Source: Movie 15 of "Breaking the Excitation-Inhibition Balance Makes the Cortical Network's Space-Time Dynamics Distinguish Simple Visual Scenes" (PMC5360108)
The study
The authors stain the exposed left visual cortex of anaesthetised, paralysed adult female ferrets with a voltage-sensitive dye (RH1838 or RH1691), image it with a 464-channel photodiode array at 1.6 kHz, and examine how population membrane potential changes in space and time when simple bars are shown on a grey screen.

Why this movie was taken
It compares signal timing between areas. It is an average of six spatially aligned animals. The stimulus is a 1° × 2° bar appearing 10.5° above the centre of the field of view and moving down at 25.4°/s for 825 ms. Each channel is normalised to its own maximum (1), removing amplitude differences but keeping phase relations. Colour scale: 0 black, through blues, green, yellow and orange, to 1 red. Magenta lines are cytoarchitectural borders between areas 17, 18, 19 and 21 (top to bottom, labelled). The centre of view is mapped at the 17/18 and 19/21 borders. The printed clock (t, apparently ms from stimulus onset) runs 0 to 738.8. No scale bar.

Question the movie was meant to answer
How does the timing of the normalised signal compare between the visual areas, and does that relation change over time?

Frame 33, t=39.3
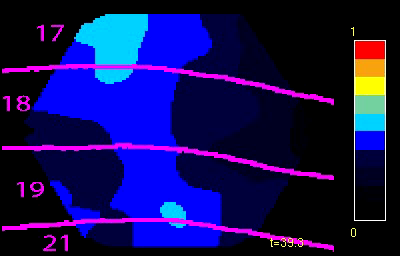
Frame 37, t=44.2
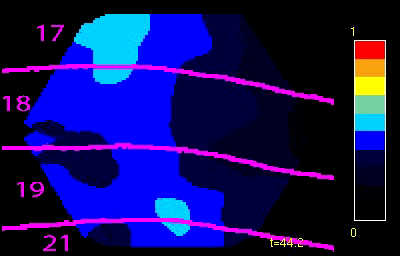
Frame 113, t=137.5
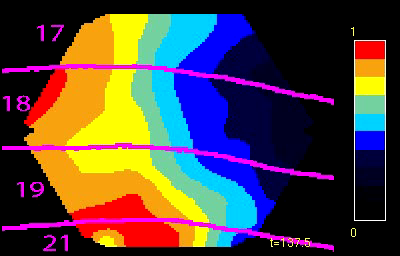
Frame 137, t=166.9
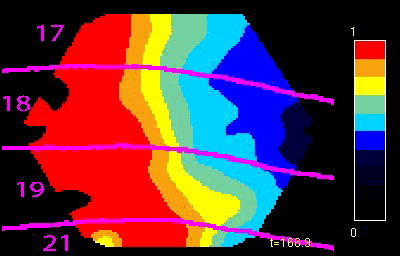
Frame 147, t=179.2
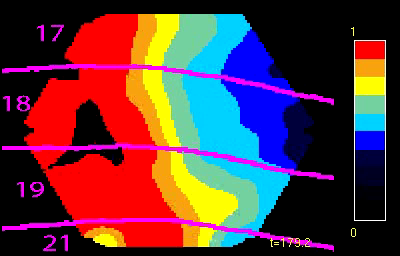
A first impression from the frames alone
Depolarisation reaches cortex ahead of the bar first in 19/21, then in 18 and 17. Seen: a tongue of rising potential bulges medially along the 19/21 border by frames 69-104 while 17/18 at the same level is still low. It then extends up across the 18/19 border, with a step-like protrusion from 19 into 18 at frames 137-155. The bar is still more than 6° above centre. Known: a 19/21 to 17/18 wave at about 115-160 ms has been attributed to feedback in ferret (PMC3691547). Inference: feedback may raise membrane potential in 17/18 along the future path, but direction of motion cannot yet be separated from symmetrical onset spread. It retreats by about 258 ms, so it is transient rather than a steady prediction.

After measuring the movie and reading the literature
Higher visual areas lead the advance spread
Ahead of a moving bar, the averaged voltage signal in ferret visual cortex rises tens of milliseconds earlier in areas 19/21 than in 17/18, as the source paper already reports, and about half or more of that lead may come from the bar's starting point lying closer to that cortex in 19/21.

A bar appears high in the visual field and moves down, so its image in cortex travels from the lateral to the medial side and reaches the medial flank only after about 450 ms. The first reader noticed that this flank rises much earlier, first in areas 19/21.

The pixels confirm it. In 5 of 5 flank columns of the one averaged movie, 19/21 rises before 17/18; at x=170 the order is 74 ms in 21, 91 in 19, 128 in 18 and 135 in 17. The rise runs about 8-9.7 degrees ahead of the bar and falls back by 258 ms. The lateral side shows the same lead, so it is not confined to the path ahead.

The cause is untested, because the files hold no stationary-bar dye movie and no inactivation or laminar test. The single-animal movies speak partly against feedback. At the bar's own site 17/18 starts first in 4 of 4. A clear onset lead of 19/21 on the path side appears in 1 of 4, the one with the same stimulus; yet by peak rate of rise 19/21 is earlier in 3 of 4.

A distance-matched test was added. The 19/21 focus lies nearer the flank than the 17/18 focus. When each area is timed by distance from its own focus, the onset lead disappears, both in Movie 6 and in the averaged movie. Half-rise still leads in 19/21 by 27 ms near the focus and 5-8 ms far from it, and peak rate by about 3-12 ms or more. So map geometry could account for the first appearance of the lead, but something else, feedback being one candidate, makes 19/21 rise faster. Foci were picked from the same data, and the 17/18 focus lies at the array edge.

Direction also matters little early on in 17/18: in Movies 4 and 5 the bar leaves one point in opposite directions, and activity shifts laterally in both. In 19/21 there is a modest difference by direction. This is one pair.

The source paper states the main finding: 19/21 leads from 60 to 116 ms and 17/18 catches up by 160 ms. It also plots the opposite sign for first excitation, so the sign depends on the measure. The nearest other paper opened, PMC3691547, had already described the advance increase in 19/21, its return to 17/18 and an average 8-degree pre-depolarisation. What remains as new is small: the distance-matched comparison, in two movies.

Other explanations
1. Feedback from 19/21 raises 17/18 along the future path (about 25% as main cause; about 50% as one contributor). For: order 21/19 then 18 then 17 on the flank; half-rise and peak-rate lead left after distance correction; peak rate earlier in 19/21 on the flank in 3 of 4 single-animal movies; the group reports such a wave. Against: 17/18 starts first at the bar's own site in 4 of 4 (24/43, 46/61, 24/51, 29/56 ms); full onset lead in only 1 of 4; in Movie 6 the middle of 19 barely differs from 18 in the small-patch onsets (73/71, 76/85, 93/98 ms at x=140, 170, 200). Not tested causally.
2. Normalisation (about 10% as the whole cause). For: the paper's first-excitation delay has the opposite sign, 17/18 first by 8.35 ms. Against: half-rise to each pixel's own onset peak keeps the lead.
3. Motion-specific priming (under 10% for this onset-period lead). Against: Movies 4 and 5 above; Figure 1B shows an early excitation at the centre-of-view zone for bars coming from either side, which fits either account. For: in 19/21 the centroid does differ by direction, 179 to 194 px (down, 70-130 ms) against 168 to 115 px (up, 70-160 ms), so a small directional part in 19/21 is not excluded.
4. Baseline or filter artefact (about 5%). The sigma 40 ms filter is stated for the rate analysis; the uneven baseline is seen. Baseline correction keeps the lead.

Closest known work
Nearest opened: PMC3691547 (same group, same stimulus and areas; the 2017 animals also took part in it). Same: at about 120 ms areas 19 and 21 produce an increase extending in the direction of motion far ahead of the bar, it propagates back to 17/18, and a pre-depolarisation extends on average 8 deg ahead at 170-205 ms. Differs: Movie 15 shows the flank rise from about 75-110 ms and is a six-animal average. It also describes the earlier spread in all directions from the bar's site.
PMC5360108 (source, opened) reports the lead itself.
What is left as new: only the distance-matched comparison in a check, which I did not see in the passages read; two movies, suggestive.
PMC2583157 (Ahmed 2008): tried, not available. PMC4017125: opened, no match. PMC7574738 (feedback to ferret area 18) and PMC2936513 (neural field model): search openings only. Harvey 2009 and Roland 2006 were not found in the searches; known only through citations.

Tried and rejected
Raw levels without baseline correction: rejected, 17/18 starts higher at t=0. Sample points on magenta lines or outside the hexagon: masked later. Black islands inside red as signal loss: rejected, they are above scale. Direction of travel inside medial 17/18 of the main movie: plane fits too poor to claim (r2 0.01-0.30). My first draft said 19/21 does not lead in the other three movies: narrowed, because by peak rate it does in Movies 5 and 7. My first draft also put the Movie 6 flank lead at 10-27 ms for 19/21 as a whole: that holds for 21, while small patches in mid 19 differ from 18 by only about -2 to 9 ms; larger patches give 8-12 ms. The one-level step at frames 133-155 is not used as evidence. The stationary-bar dye test could not be run as a movie.

